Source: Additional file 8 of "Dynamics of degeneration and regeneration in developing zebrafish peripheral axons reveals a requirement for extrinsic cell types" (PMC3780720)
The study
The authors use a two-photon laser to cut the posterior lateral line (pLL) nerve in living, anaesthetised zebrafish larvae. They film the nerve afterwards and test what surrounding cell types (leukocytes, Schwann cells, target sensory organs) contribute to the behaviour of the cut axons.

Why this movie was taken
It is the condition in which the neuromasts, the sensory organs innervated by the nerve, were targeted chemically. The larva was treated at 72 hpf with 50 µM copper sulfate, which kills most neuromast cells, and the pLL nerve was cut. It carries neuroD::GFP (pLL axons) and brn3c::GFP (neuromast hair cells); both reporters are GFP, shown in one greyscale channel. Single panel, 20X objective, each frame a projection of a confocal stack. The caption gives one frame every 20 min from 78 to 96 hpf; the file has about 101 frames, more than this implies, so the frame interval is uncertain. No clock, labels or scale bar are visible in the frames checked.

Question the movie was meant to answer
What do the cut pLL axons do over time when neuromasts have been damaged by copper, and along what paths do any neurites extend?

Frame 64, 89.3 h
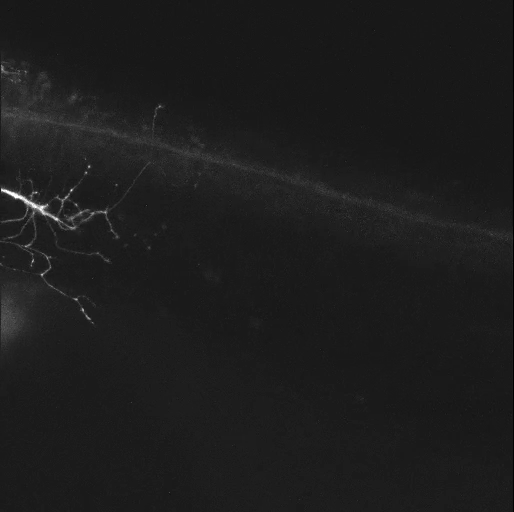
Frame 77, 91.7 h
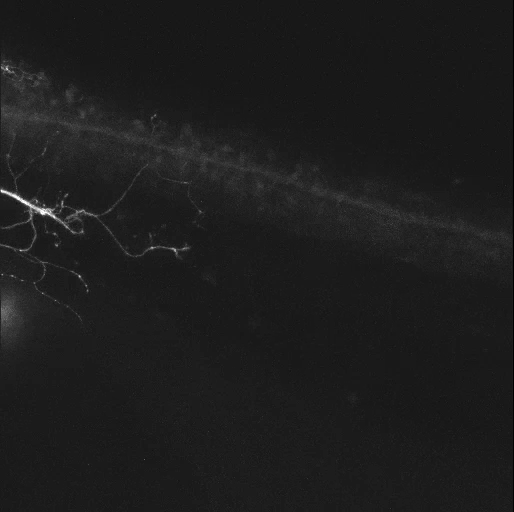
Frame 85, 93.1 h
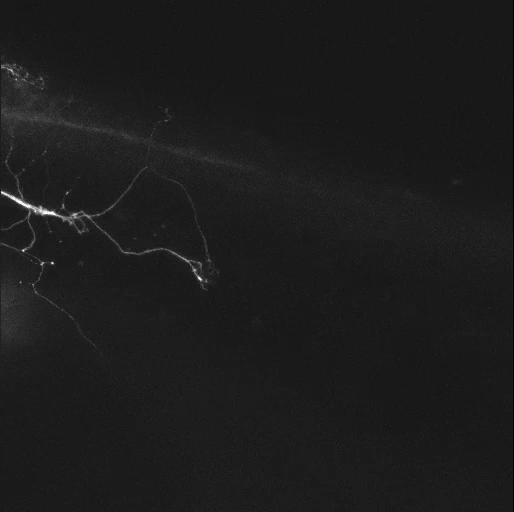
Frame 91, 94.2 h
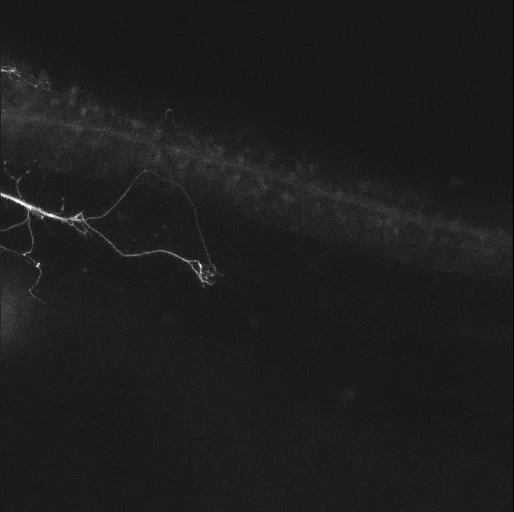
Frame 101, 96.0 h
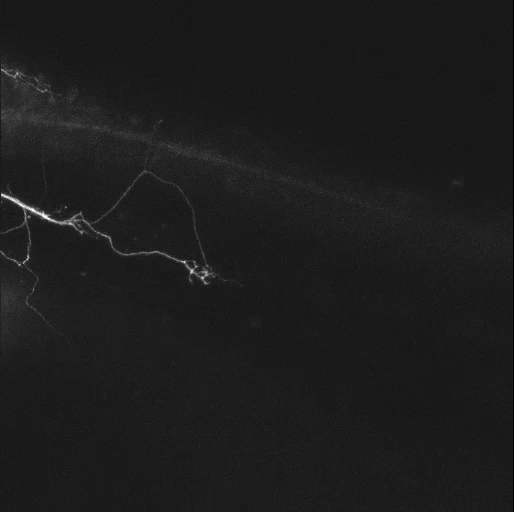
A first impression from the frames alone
Two neurites on separate routes converge on one persistent dim body, stop and arborise there. The frames show a leading neurite through the gap and an arm descending from the dorsal detour reaching the same spot by about 92 h. Advance then gives way to a compact, reshaping arbor for about 3 h. The descending arm was already heading ventrally toward this spot at 91.3 h, before the leading neurite arrived, so two different approaches end at one place. Inference: the body offers a stop or attraction cue. It could be neuromast support cells left after copper, a Schwann-cell remnant or a debris-laden cell. If support cells, axons can find and arborise on a target without visible hair cells.

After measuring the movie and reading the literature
Regrowing fish axons meet at a faint body
In one zebrafish larva, two regrowing nerve branches touch each other and then form a small tuft at a faint body that may be a sense organ, but one twig grows on past it, and the movie may not be the copper-treated fish its caption describes.

In one larva, two regrowing lateral line branches take different routes and finish at one dim body. That much is seen. Whether the body attracted or stopped them is untested: there is no marker, no depth and no repeat.

The body is about 15 pixels wide, just below the old nerve line, and its weak contrast stays flat until the axons arrive. One branch crosses the gap; the other detours dorsally and turns down by frames 72-77. By frame 84 both are there, and a restless tuft covers the body to the end.

Three measurements go against a simple stop cue. The branches first touch each other at frames 79-80, about 40 pixels above the body. A fine twig leaves tailward from about frame 91 and ends some 30 pixels beyond, so growth slows from about 5 to 1-1.6 pixels a frame and does not halt. And of two dim bodies measured, only one is reached, although the other lies off the path.

The likeliest identity, inferred, is a weakly labelled neuromast. Size and place fit, and in S13 one similar body brightened into hair cells. Here it never brightens. Dynamic neuromast reinnervation after nerve cut is already described (PMC4214607; PMC12848573), so what remains new is one two-route meeting. None of five other movies repeats it, but none offers a fair test.

The label on the movie is also in doubt. In 7 of 10 supplement files checked, content and caption disagree. The printed 'Copper' panel, Fig 6E, matches by eye the last frame of S12, captioned as leo1. The present movie shows no returning hair cells, contrary to its caption, and resembles the Schwann-cell-depleted larva of Fig 6B. It lacks the row of ganglion-like cells seen by eye in the five other movies. Against this, one small spot below the cord is visible early, Fig 6B shows gut cells that this movie lacks, copper fish also wander, and no printed panel matches S8. Automated counting failed. I put 65% on the larva not being the copper one. S7 and S16 could not be opened to settle it.

If the larva was not treated with copper, hair cells may be present but weakly labelled, and 'a target found without hair cells' does not follow. That reading keeps about 8%.

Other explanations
1. Copper-surviving neuromast support cells without hair cells (about 15%). For: the caption; dim and persistent. Against: no brightening; label doubtful. Untested: no support-cell marker.
2. Contact between the axons brought them together and the body is incidental (about 15% as sole cause). For: first contact about 40 px from the body at frames 79-80; second dim body ignored. Against: both still settle at the body's edge after that branch withdraws; the second body lies off the nerve path, a weak control.
3. Schwann-cell remnant or debris-laden phagocyte (about 7%). For: becomes visible beside the degenerating stump. Against: persists for many hours while debris fades, and barely moves.
4. General slowing of growth unrelated to the body (about 3% as sole cause). For: other branches thin or retract late; Fig 6B has a tuft with no evident body. Against: the twig still advances at the end.

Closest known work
Nearest: PMC4214607 (opened, passages): after nerve cut, neuromast reinnervation is dynamic with promiscuous but non-random targeting; without Schwann cells axons explore, grow and retract, and supernumerary neuromasts form. Same: wandering axons, neuromast reinnervation. Left as new: only this one two-route meeting at one dim body.
PMC12848573 (opened, passages): pioneers pass a denervated neuromast and a follower enters about 6 h later. Same: entry and passage beyond. Differs: order, and hair cells present.
PMC3780720 (source, opened): wandering then rejoining; no arborisation on a hair-cell-free body described.
PMC9789251 (search abstract only): copper causes hair-cell loss and nerve terminal retraction.

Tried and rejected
Body in frames 1-20: hidden by stump glare, so its origin cannot be dated. Second dim body as control: off the neurite paths, so weak. Phase-correlation drift: unstable, not used. DoG counting of ganglion-like cells: peaks fell mostly on the nerve and the test did not cleanly find the cells visible by eye in other movies, so its null does not count. Tip tracking: mixes two neurites after frame 77 and loses the late twig. Fig 6E against S12: compared by eye only, not registered.

